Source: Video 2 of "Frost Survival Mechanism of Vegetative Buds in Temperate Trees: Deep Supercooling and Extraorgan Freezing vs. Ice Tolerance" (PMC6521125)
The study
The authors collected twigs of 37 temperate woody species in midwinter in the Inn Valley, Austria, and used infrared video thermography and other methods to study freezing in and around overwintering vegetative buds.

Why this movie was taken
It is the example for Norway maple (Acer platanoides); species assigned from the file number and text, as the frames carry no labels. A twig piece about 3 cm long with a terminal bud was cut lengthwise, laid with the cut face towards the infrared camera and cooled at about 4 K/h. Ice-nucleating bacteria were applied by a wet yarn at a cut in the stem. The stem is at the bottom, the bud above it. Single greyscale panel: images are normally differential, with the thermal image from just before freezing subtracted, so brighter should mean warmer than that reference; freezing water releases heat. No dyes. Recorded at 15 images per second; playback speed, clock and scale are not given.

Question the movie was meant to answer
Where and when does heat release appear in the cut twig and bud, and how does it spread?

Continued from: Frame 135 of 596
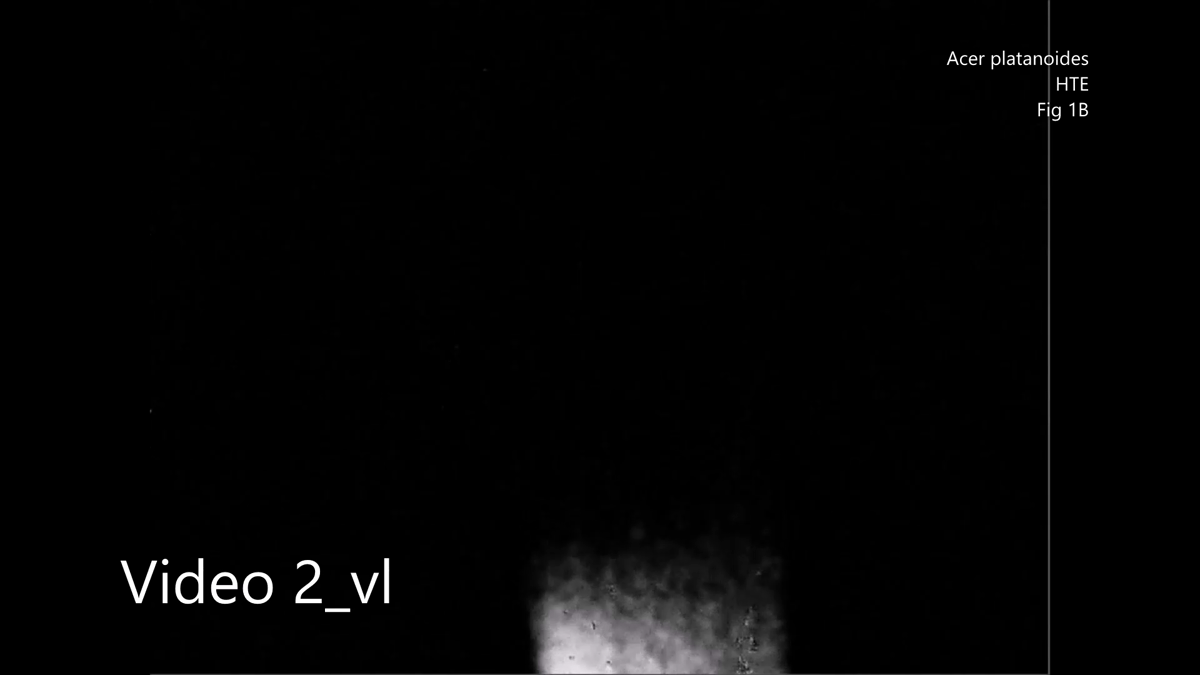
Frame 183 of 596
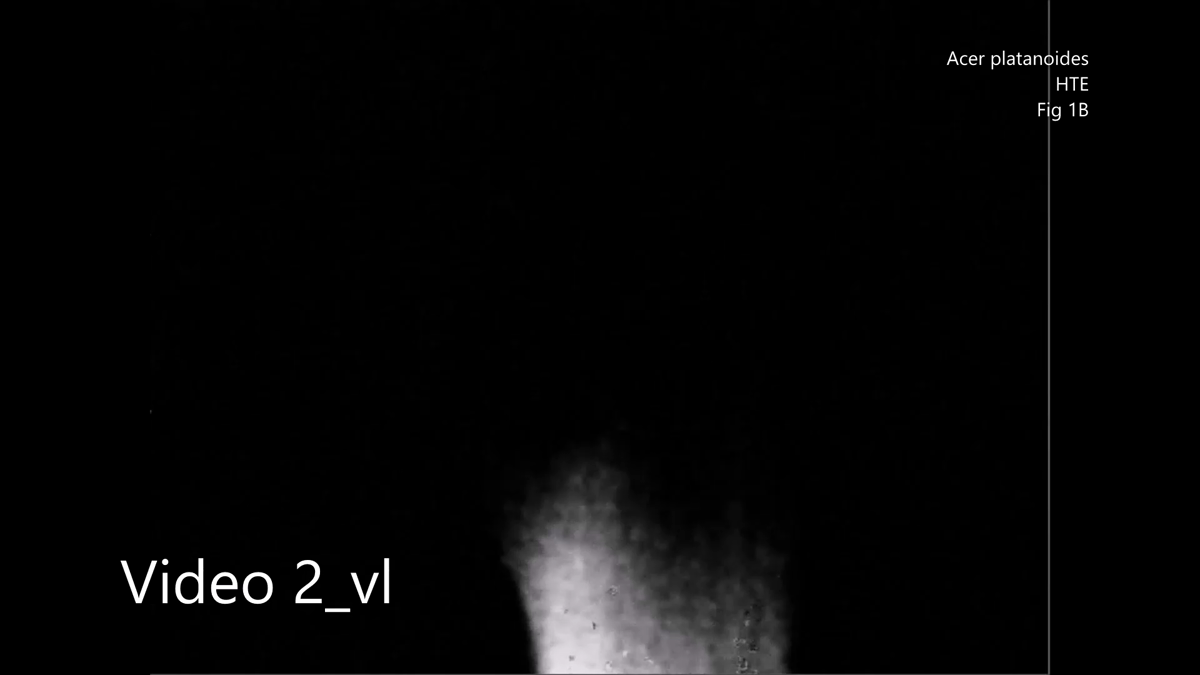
Ice is now climbing one side of the maple stem, and the opposite side lags well behind. The bright flank lengthens upward at nearly full strength, slowly at first and then faster, as far as the stem's flared shoulder. A fainter tip curves inward toward the bud base. Heat conducted from the cut would fade with distance, so water higher up must be freezing too. This makes my yarn-only explanation unlikely and supplies the upward travel I had said was missing.

The front keeps to a lengthwise band, as expected if it follows the xylem on one side of the pith, although warmth reaching the outer edge means the bark may be freezing or heated by conduction. The pith and far flank stay dim except near the cut. Probably pith conducts ice poorly sideways, and cutting the twig lengthwise left the two xylem strips poorly connected.

The bud shows no exotherm, so whether ice will cross its base remains open.

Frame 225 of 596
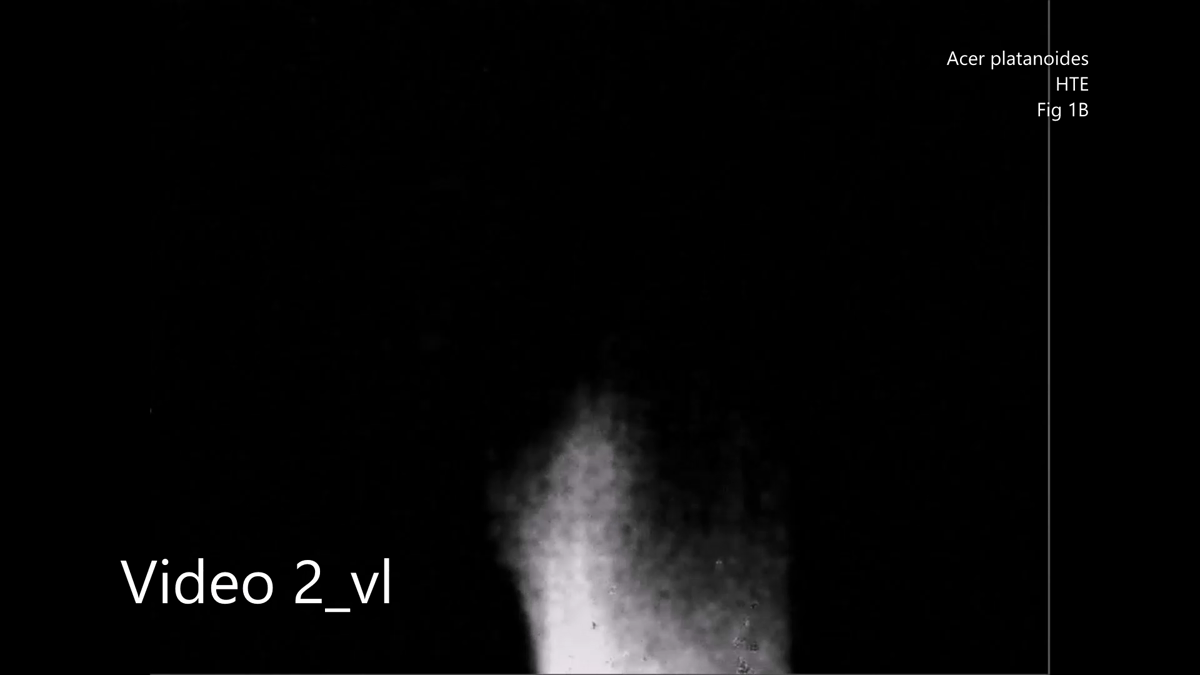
Ice is still climbing the same side of the maple stem, and the lead now looks more like xylem than bark. The warm band lengthens fairly steadily into a narrow tip that leans inward toward the bud base, and its brightest part forms a lengthwise core just outside the dark pith. The outer tissue of the flared shoulder warms later and more weakly, so bark is probably being heated from the xylem or freezing after it. This weakens the bark-led alternative I left open.

The band's inner edge stays fairly sharp beside the upper pith, suggesting that little ice crosses sideways there. Near the cut, the pith first loses about a third of its signal, darkest around frame 205, then warms past its earlier level, and the far flank dips and recovers with it. Ice can't melt and re-form that way in a cooling twig, so conducted heat on top of small air-temperature or baseline swings explains this warmth at least as well as local freezing. Faint streaks higher on the far flank are too close to noise to show a second xylem front.

The bud's interior and scales still show no exotherm. The front's tip is nearing the bud base, but hasn't visibly entered the bud.

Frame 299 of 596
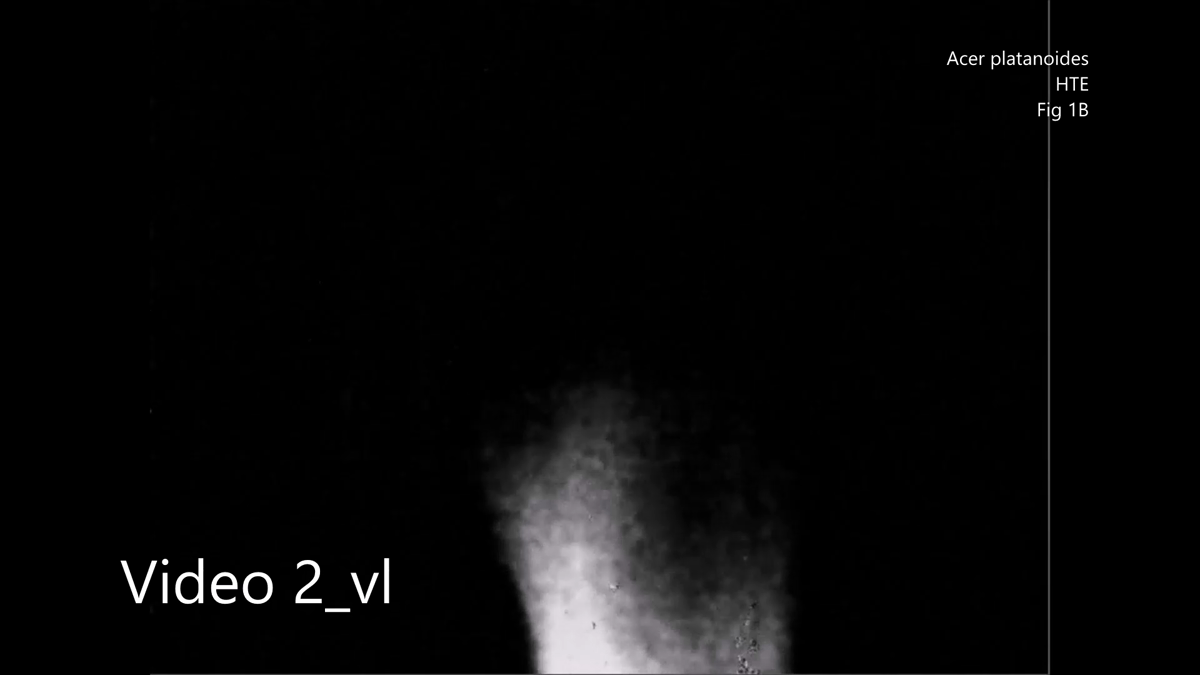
Ice has probably stopped advancing in the maple stem: the warm band's upper limit hardly changes and stays just below the bud base. The whole twig first brightens to a peak near frame 240, pith and shoulder included, then loses warmth together within a few frames. Because every tissue shares that swing, a baseline or air-temperature change is the likeliest cause. The tip doesn't recover fully and ends almost a third weaker, while the strip below it returns to about its earlier level. Most likely the readily frozen xylem sap near the tip has released its latent heat and is cooling, while freezing continues lower down. The core beside the cut has reached the display's ceiling, so its steadiness can't show that freezing there is constant. Bark-side warmth comes and goes without a clear lasting gain.

The pith just above the cut ends with less warmth, leaving a dark wedge between the bright flank and a weak, short patch on the far flank. That patch, slightly warmer than the pith beside it, suggests separate freezing there, but the pith has dipped and recovered before, so the wedge may be another swing.

The bud still shows no exotherm. A barrier at its base would fit, but weak freezing could be hidden by the display range.

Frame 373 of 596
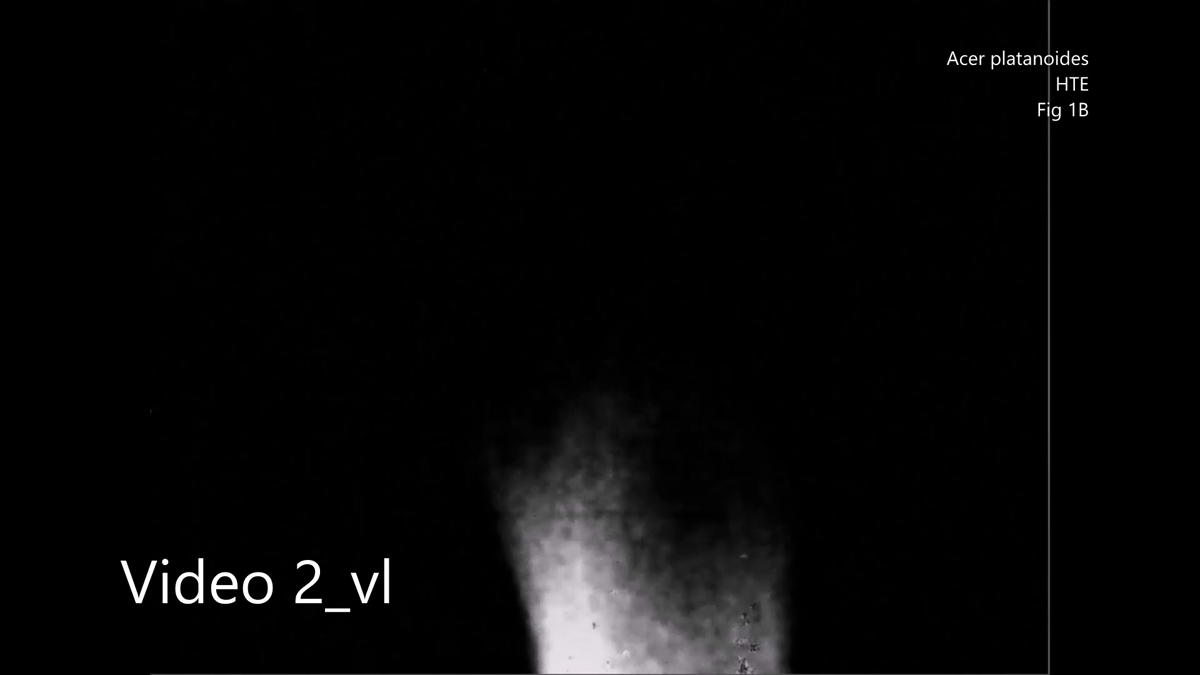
The maple stem is still releasing freezing heat low down, while the upper part of the active xylem strip goes on cooling. After a brief twig-wide brightening, the tip loses about half its signal between frames 321 and 331, without any advance toward the bud. All tissues drop together then, so a baseline shift probably contributes, but the pith and far flank recover afterwards and the tip doesn't. This supports sap near the tip having given up most of its latent heat. Near the cut, larger water reserves or slower freezing of extracellular water in living tissue probably sustain the warmth, helped by conduction; the core there is at the display's ceiling, so a slow decline would not show.

The far flank gains nothing lasting: its patch brightens and fades with the rest of the twig and ends about as warm and as high as it began. The pith between the flanks swings more strongly and also ends near its starting level, so its earlier loss wasn't lasting. A second, slower site of freezing on the far flank remains possible but gets little new support.

The bud shows no exotherm. The stalled front still fits a barrier at its base, but ice could also have run out of readily frozen sap below it.

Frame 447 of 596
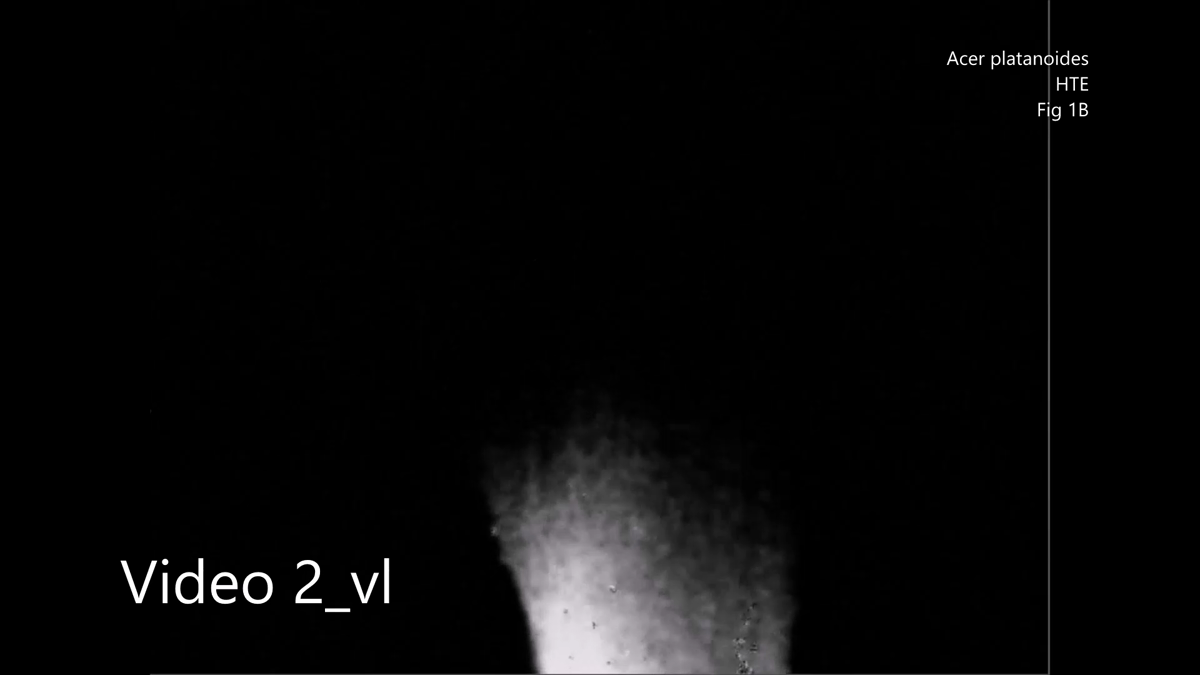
The maple stem goes on releasing freezing heat from the same lower flank, with no new ice front. The core beside the cut stays at the display's ceiling, so it is still well above its reference temperature, though a gradual decline there would be hidden. The upper limit stays below the bud base, and the narrow tip has blurred into a broad, sloping dome.

The pith now looks warm right across to the far flank, but it filled like this once before within the interval, then went dark again before refilling. Ice cannot form, vanish and re-form on that rhythm. The mid-height pith loses over half its signal and regains it while the strip's upper part changes by only about a sixth. Low-water pith probably stores little heat, so small air-temperature swings move it more than the wetter xylem; a baseline shift could add to this but would not single out the pith. The far flank's patch rises and falls more weakly alongside it with no net gain, so separate freezing there stays uncertain.

The bud shows no exotherm.

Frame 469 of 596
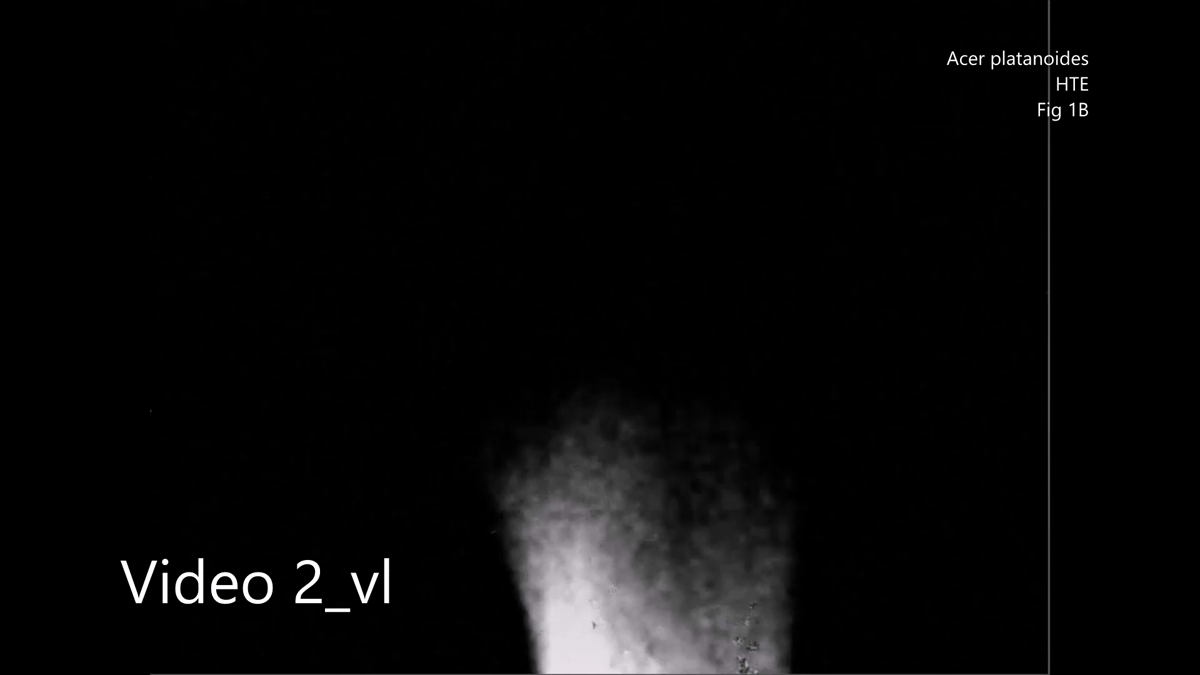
The maple stem is still releasing freezing heat along the same lower xylem strip, and ice has made no visible advance into the bud. The core beside the cut stays at the display's ceiling while the diffuse upper limit stays below the bud base, so continued freezing low in the stem, helped by conduction, still fits best.

The far flank is what changes most: midway up the stem its warmth grows by almost half and reaches higher, while the pith beside it dims slightly and again separates the two flanks. Heat conducted across the pith should have warmed the pith first, so this favours separate freezing on the far flank; it may instead be wetter tissue that holds its heat longer than low-water pith. The rise is concentrated in the last few frames, so it needs to persist to count as a new freezing site. The outermost bark on the bright side dims late on, probably through surface cooling, but that is close to the flicker.

The bud shows no exotherm, so a barrier remains possible but unproven.

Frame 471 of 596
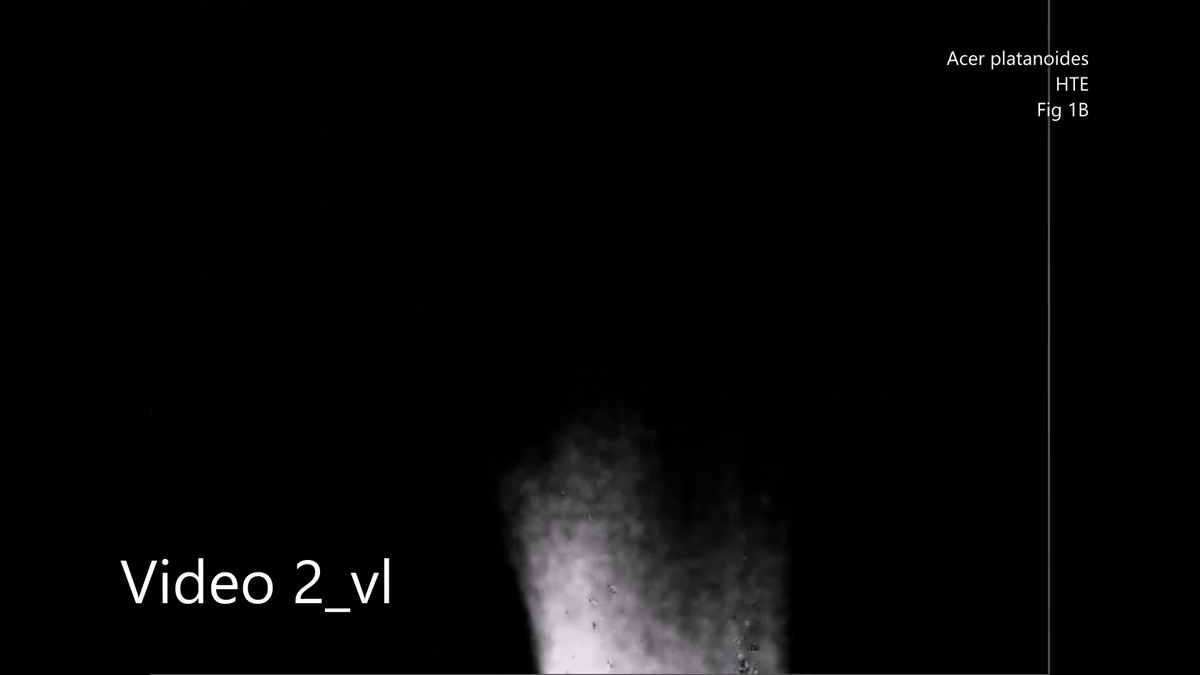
The maple stem probably hasn't changed its ice content here, although its warmth drops across both flanks and the pith at once within two frames. The brightest tissue shrinks back toward the cut and the faint upper limit sinks slightly, but this can't be ice retreating, since ice shouldn't melt in a twig that is still being cooled. If the frames are closely spaced in time, wet xylem couldn't cool this quickly either, so a baseline shift or a skip in the recording is likelier than freezing coming to an end.

The pattern of heat survives the drop: the lower xylem strip stays warmest beside the cut, while the upper pith beside it is darker and more sharply bounded. The far flank now dims almost as much as the pith, which weakens my suggestion that it is wetter tissue holding its heat longer.

The bud shows no exotherm.

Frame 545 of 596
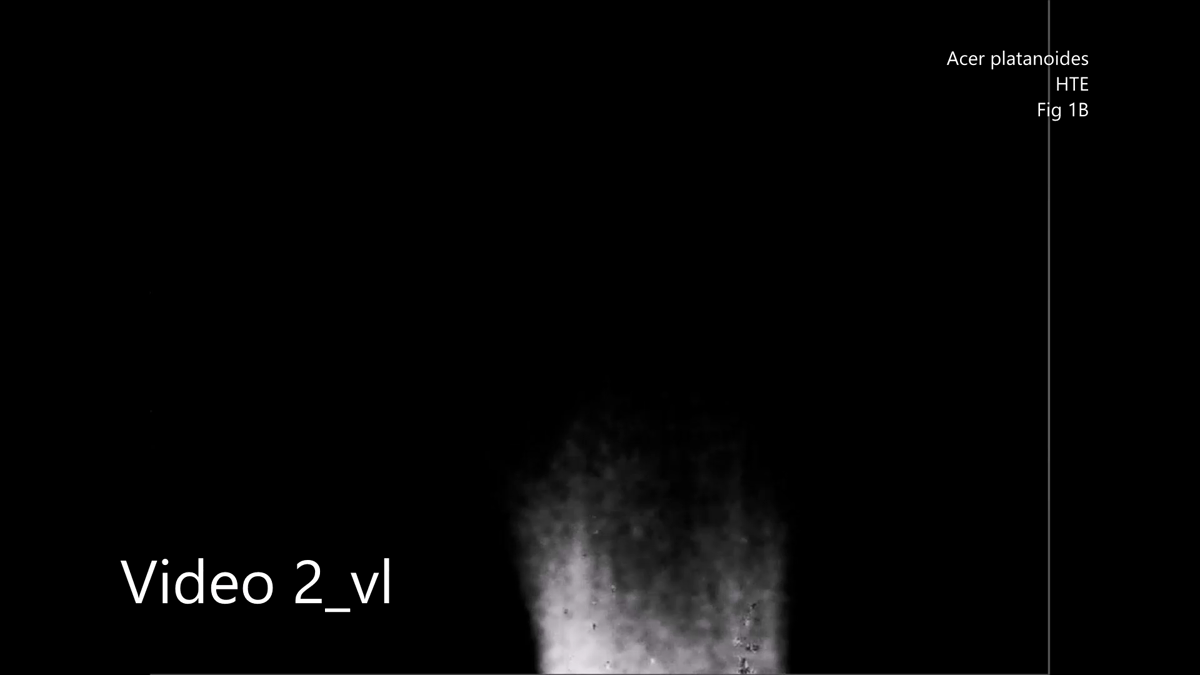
The maple stem now holds heat in two lengthwise strips, one on each side of the pith, so the slower far flank is probably freezing too. From about frame 505 its warmth strengthens and climbs gradually, until it reaches about three-quarters of the first strip's height above the cut, and when the pith between them goes dark late in the interval, the far strip stays warm. This revives separate freezing there, which I doubted when both dimmed together. Conduction across a colder pith cannot explain it, though heat or ice passing round through the uncut wood behind the face could contribute. The matching positions suggest two sides of one xylem ring.

The first strip is winding down: its upper part loses about a third of its signal, the core beside the cut falls back below the display's ceiling and narrows toward the xylem, and the bark side and shoulder dim, as expected if less latent heat remains to warm the surface. The pith's brief darkening and partial refilling again looks like low heat storage.

Neither strip has visibly crossed the bud base, and the bud shows no exotherm. The far strip is still lower than the first, so it can't yet separate a barrier at the bud base from sap running out.

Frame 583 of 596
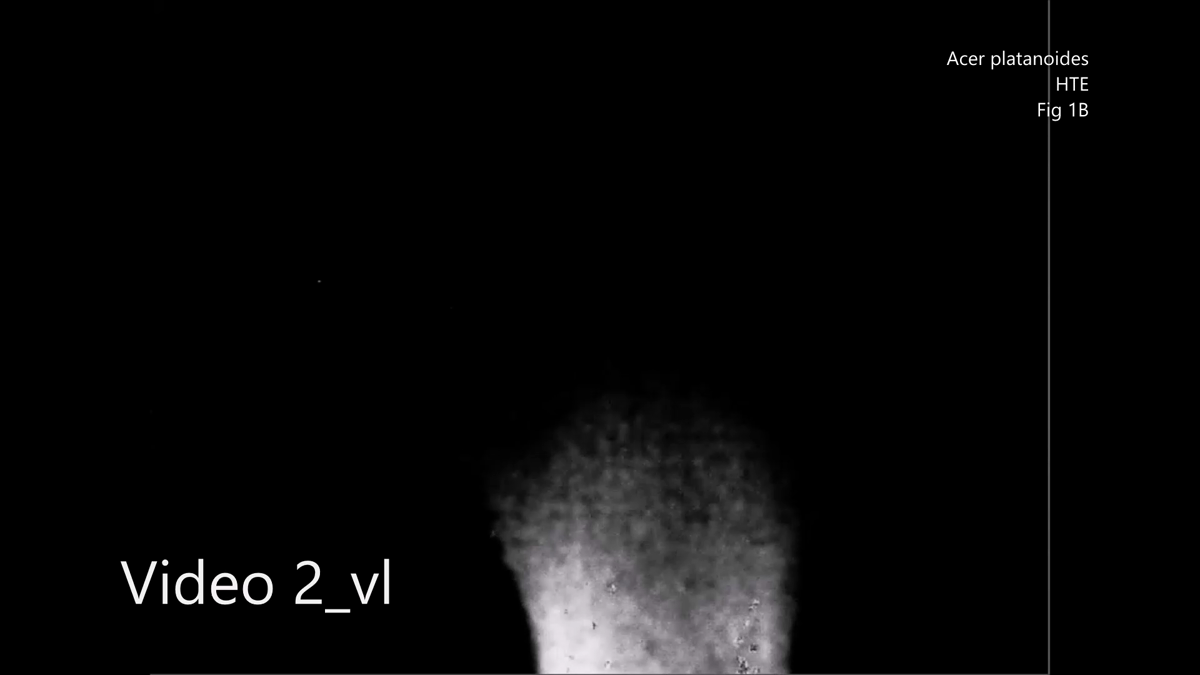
The maple stem now holds freezing heat across nearly its whole width, and the two xylem strips are blending into one broad dome beneath the bud. The far flank goes on strengthening and climbs by about a third of its previous height, which makes its own freezing more likely than a passing swing. The upper pith fills in between the strips. The first strip recovers part of what it had lost but stays well below its earlier strength higher up, so its earlier decline probably mixed real cooling with a baseline swing. The last few frames add a similar amount of warmth to every tissue at once, which is more likely a baseline rise than new ice, and the black background would hide it.

Heat conducting sideways from both strips would produce this blurring, and slower freezing of extracellular water in living bark and pith could add to it. The pith still dips and refills, so its warmth isn't proof of ice there.

The dome's faint upper edge rises toward, but not past, the height the first strip reached earlier, and doesn't extend into the bud. The bud still shows no exotherm, consistent with an ice barrier at its base, although weak freezing could remain hidden.

